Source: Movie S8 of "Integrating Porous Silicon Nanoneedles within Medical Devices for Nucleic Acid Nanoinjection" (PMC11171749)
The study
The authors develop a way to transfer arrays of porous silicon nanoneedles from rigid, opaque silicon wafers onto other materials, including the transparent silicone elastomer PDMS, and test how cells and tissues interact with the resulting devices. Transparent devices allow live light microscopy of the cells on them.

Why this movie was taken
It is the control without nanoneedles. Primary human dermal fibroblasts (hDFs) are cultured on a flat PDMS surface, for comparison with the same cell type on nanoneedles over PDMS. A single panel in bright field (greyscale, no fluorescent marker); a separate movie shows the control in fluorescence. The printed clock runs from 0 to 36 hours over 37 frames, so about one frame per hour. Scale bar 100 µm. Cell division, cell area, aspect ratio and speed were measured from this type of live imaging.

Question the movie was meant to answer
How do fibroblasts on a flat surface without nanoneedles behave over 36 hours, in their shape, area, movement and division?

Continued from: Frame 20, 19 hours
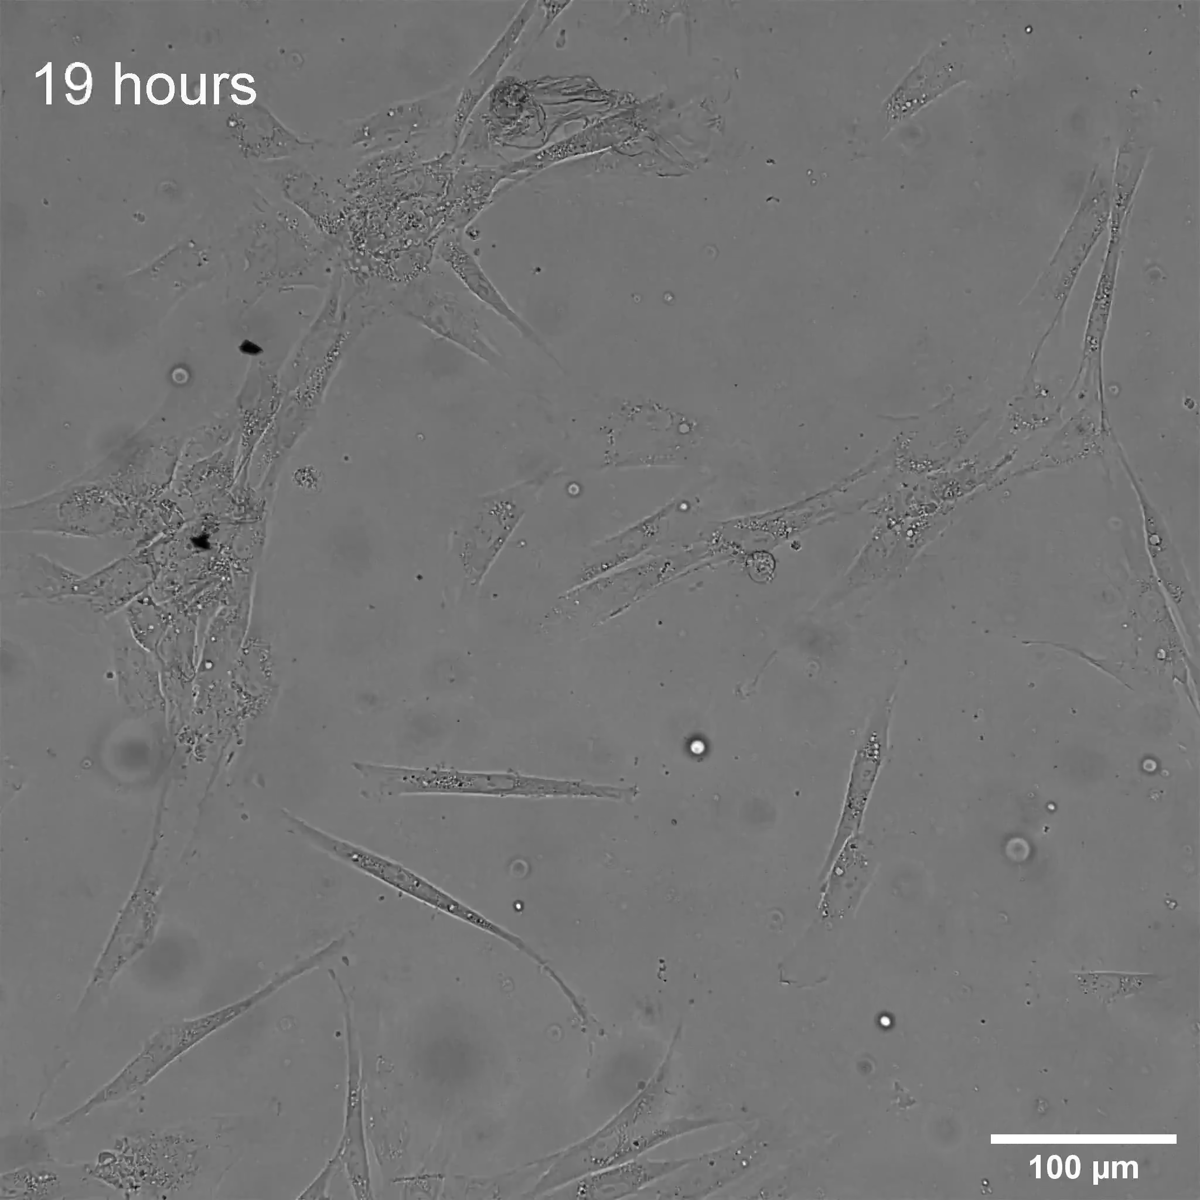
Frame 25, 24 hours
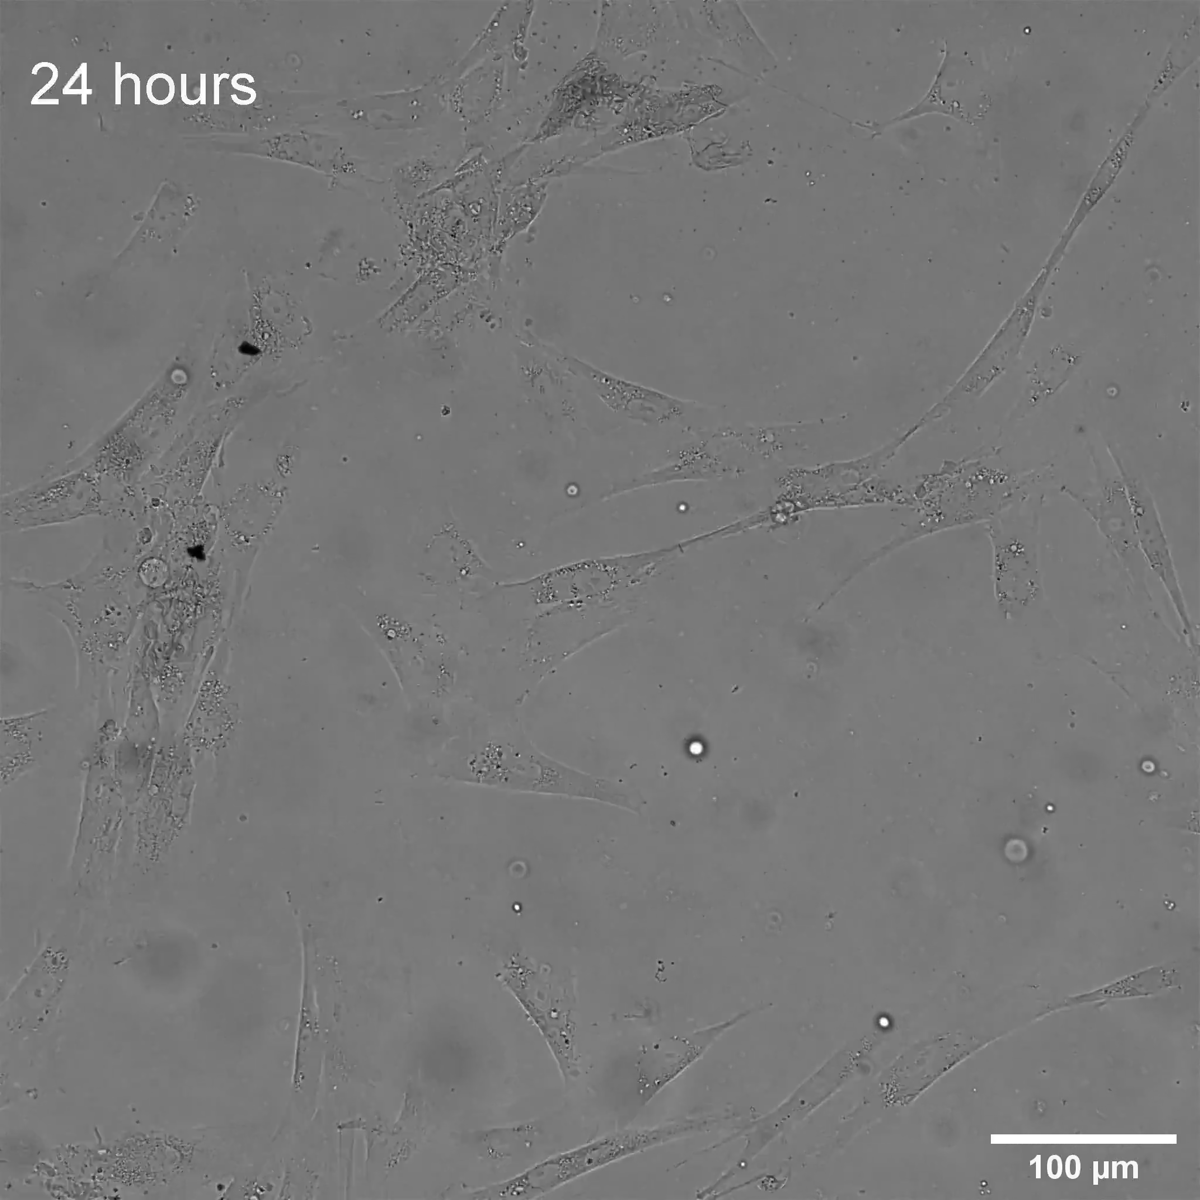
The fibroblasts are now breaking apart the links that held them, as traction outpaces the remaining cell contacts. The bridge between the uppermost and particle-containing patches draws down to a narrow strand by 22–23 hours, then gives way by 24, its ends pulling back toward each patch as expected for a link under tension.

The isolated cell and its recruit stretch apart at 20 hours, part by 21 and crawl in opposite directions. The first covers roughly 120 µm to return to the right-hand group, consistent with contact inhibition and still not division.

The spindle below the former polygon shows the slow rear release proposed earlier: a broad front forms by 22 hours, then the tail snaps in, shortening the cell from about 190 to 80 µm in the last hour. The former polygon becomes a wedge but barely travels.

Some cells fail instead. The small sphere that never spread, carried along on the right-hand strand, shrivels to a granular remnant by 20 hours and loses its signal in the paired fluorescence recording, as expected if its membrane ruptured. In the particle-containing patch a body about 15 µm across appears by 23–24 hours with smaller beads around it. In that recording one broad labelled cell breaks into these pieces between 22 and 23 hours, so they are probably remains of a dying cell rather than a vacuole or mitosis.

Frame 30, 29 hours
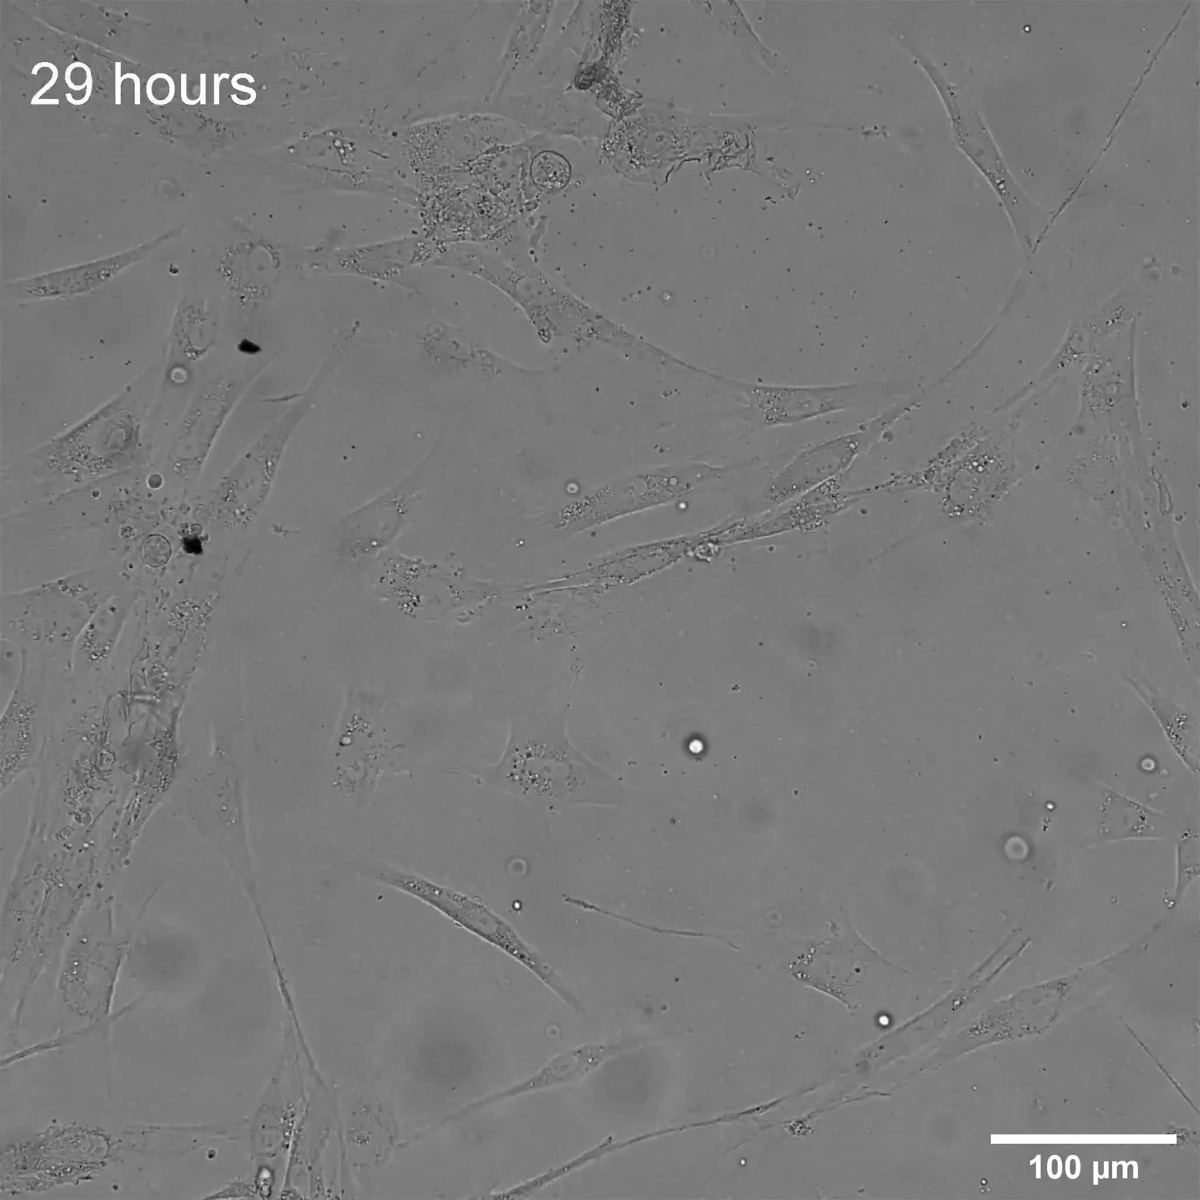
The fibroblasts are rebuilding links as well as breaking them, so dispersal has become a turnover of contacts. Cells leaving the uppermost patch string out by 26–27 hours into a curved chain that reaches the right-hand group, while others extend back toward the particle-containing patch and probably touch it, so the lost bridge was not a final separation.

Slow rear release recurs: the strand above the right-hand group moves its body into the group by 27–28 hours, leaving a fibre over 100 µm long, probably a membrane tail still held by old adhesions. The spindle below the former polygon re-extends to well over 140 µm after nearing the former recruit around 26–27 hours, and the two move apart, consistent with contact inhibition. The former polygon, now three-pointed, still barely travels.

The 15 µm body and its beads persist, as remains of a dying cell would. Another body, about 22 µm across, appears at the uppermost patch by 28 hours. It forms from a cell already compact and perched on the patch edge, which draws in and rounds over 26–29 hours. Detachment or death is likelier than mitotic rounding, although one hour-spaced view cannot exclude mitosis; no daughters are visible.

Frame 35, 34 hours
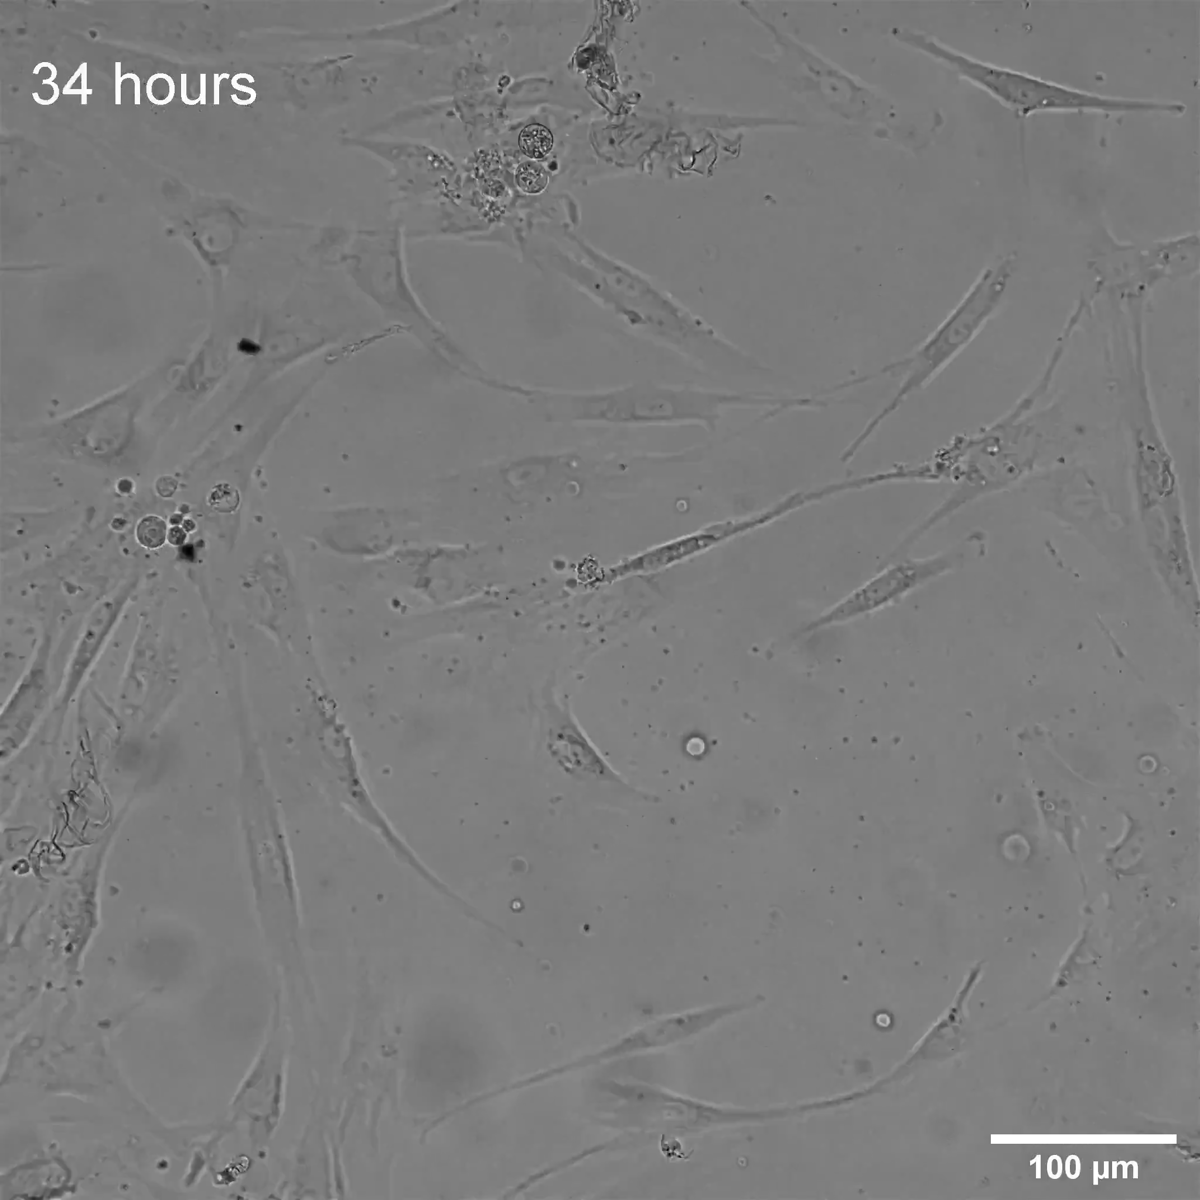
A fibroblast divides, the first clear division in this movie. The cell recruited earlier from the right-hand group is a lone spindle at 31 hours, with a process reaching more than 100 µm from its body. By 32 hours the spindle is gone and two rounded bodies, each about 20–25 µm across, sit pressed together near that process's far end. Both flatten by 33 hours and lie about 100 µm apart by 34. In the paired fluorescence recording one labelled cell becomes two, each with roughly half its signal, so these are daughters rather than a recoiling cell. Rounding, cytokinesis and respreading therefore take about two hours, too fast for hourly frames to catch the single round stage.

Other cells keep trading contacts. One leaves the strand at the right-hand group and crawls about 100 µm, drawing its link to the chain from the uppermost patch into thin tails. Another emerges below that strand, compact at 32 hours and about 100 µm long by 34. The spindle below the former polygon lines up with a neighbour, so contact need not repel cells. The long fibre is lost by about 31 hours, supporting delayed rear release.

The 22 µm body in the uppermost patch persists beside a second sphere, arguing against mitosis. More granular spheres collect on both patches, probably dead or dying cells.

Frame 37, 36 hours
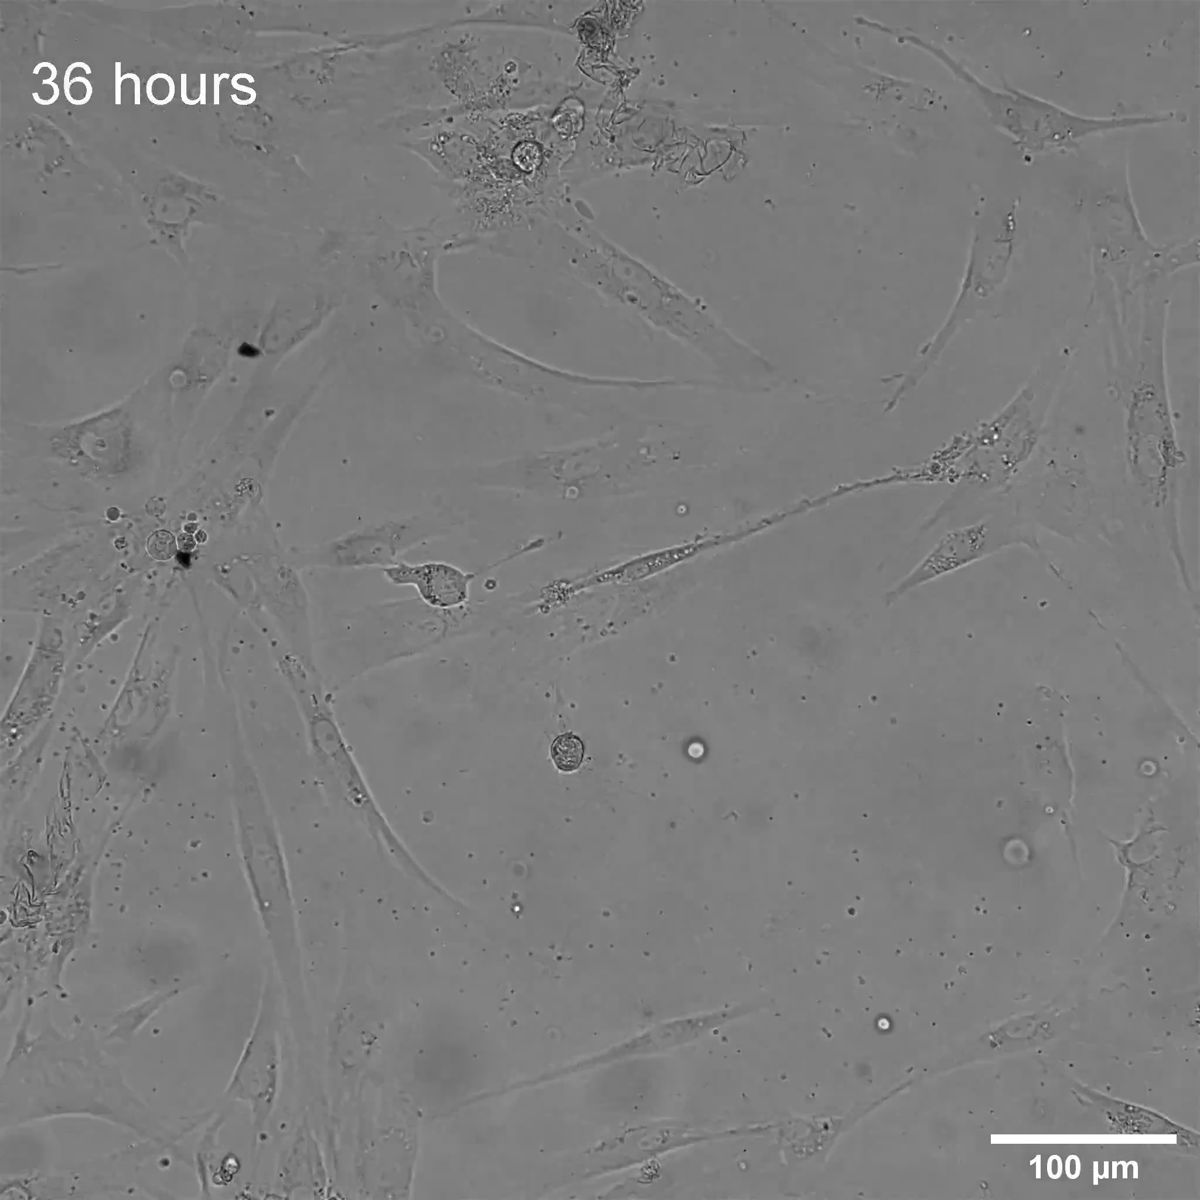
Two more fibroblasts round up in the final hour, possible entries into mitosis after the division at 31–33 hours, although the movie ends before either shows daughters. The small isolated cell in the open centre, the former polygon, is still spindle-shaped at 35 hours, then becomes a sphere about 20 µm across with faint fibres around it. Mitotic cells take apart focal adhesions and stiffen their cortex, while retraction fibres keep them attached (PMC9106588, PMC3763371). Near the left end of the long strand, a flat cell contracts into a 30 µm body with a thick stub and a thin, knobbed tail. Its asymmetry fits incomplete rounding, but also recoil or early death. Partial loss of adhesion can round an interphase cell in a similar way (PMC10165398), so with no DNA marker both stay open.

The two daughters of the earlier division have elongated and separated to about 160 µm, so both have resumed spreading and crawling. Elsewhere contacts keep turning over: by 35 hours the chain from the uppermost patch loses its link to the spindle on its right, which then moves away.

On flat PDMS, these fibroblasts have therefore spread from compact bodies, elongated, migrated with repeated contact exchange, and divided at least once.

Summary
Dermal fibroblasts turn integrin adhesion, actin protrusion and myosin contraction into spreading and crawling; in bright field those molecules are inferred from cell shape. At 0 hours the cells are compact, some aggregated. By 1 hour the first have flattened behind broad lamellae, and by 4 hours concave edges between pointed corners suggest anchored, contractile cells. From 7 to 14 hours the aggregates unpack as substrate traction overcomes cell–cell cohesion, and elongated cells crawl outward, some stretching and then shortening as the rear releases. By 19 hours spindles and aligned strands dominate. A bridge between patches breaks by 24 hours, but a new chain forms by 29, so cells continually exchange contacts rather than simply disperse. A few cells fail: a sphere that never spread shrivels by 20 hours, another cell breaks into beads by 23–24, and rounded bodies collect on the patches. Between 31 and 33 hours one spindle rounds, divides and leaves two daughters that spread and separate. At 36 hours two more cells have newly rounded, possibly entering mitosis.

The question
The movie answers most of this. Shape and movement are clear: compact cells at 0 hours spread by 4 and become spindles by 19, some over 200 µm long, while others stay broad and switch shape through 36 hours. Many migrate tens of micrometres within hours, but unevenly; the former polygon polarises yet barely travels. Spread area clearly rises early, although overlapping cells and faint edges prevent a reliable average. Division does occur: a touching pair at 32 hours becomes two spread cells about 160 µm apart by 36, and the paired fluorescence recording of the same field shows one labelled cell becoming two. The dividing fraction remains unknown, because that division spans only two frames, hourly sampling can miss others, and cell number also rises by unpacking and entry from outside. A comparison with cells on nanoneedles needs that movie.

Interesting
First, meetings between fibroblasts end differently: some cells part and reverse, while others align or join chains. Contact inhibition may depend on collision angle or on cadherin adhesion. I am confident of the varied outcomes, not the cause. Tracking many collisions with labelled N-cadherin, with and without knockdown, would test it.

Second, tails lag for hours, then snap in or persist as fibres over 100 µm long, as at 29 hours. The dividing cell's daughters also appear near the far end of its long process, as if its last anchor set where it rounded. Slow adhesion turnover could explain both; I am fairly confident of delayed release, less of the link to division. Fluorescent paxillin and a membrane dye, with ROCK or calpain inhibition and frames every few minutes, would test it.

Third, wrinkled film reaches the uppermost patch at 15 hours and is bunched up by 19, and similar folds lie in the particle-containing patch by 24 hours and lower down by 36. Traction may be peeling adsorbed protein or cell-made matrix from PDMS; confidence is low, since drifting debris is possible. Labelled fibronectin, staining for matrix, and blebbistatin would distinguish these.

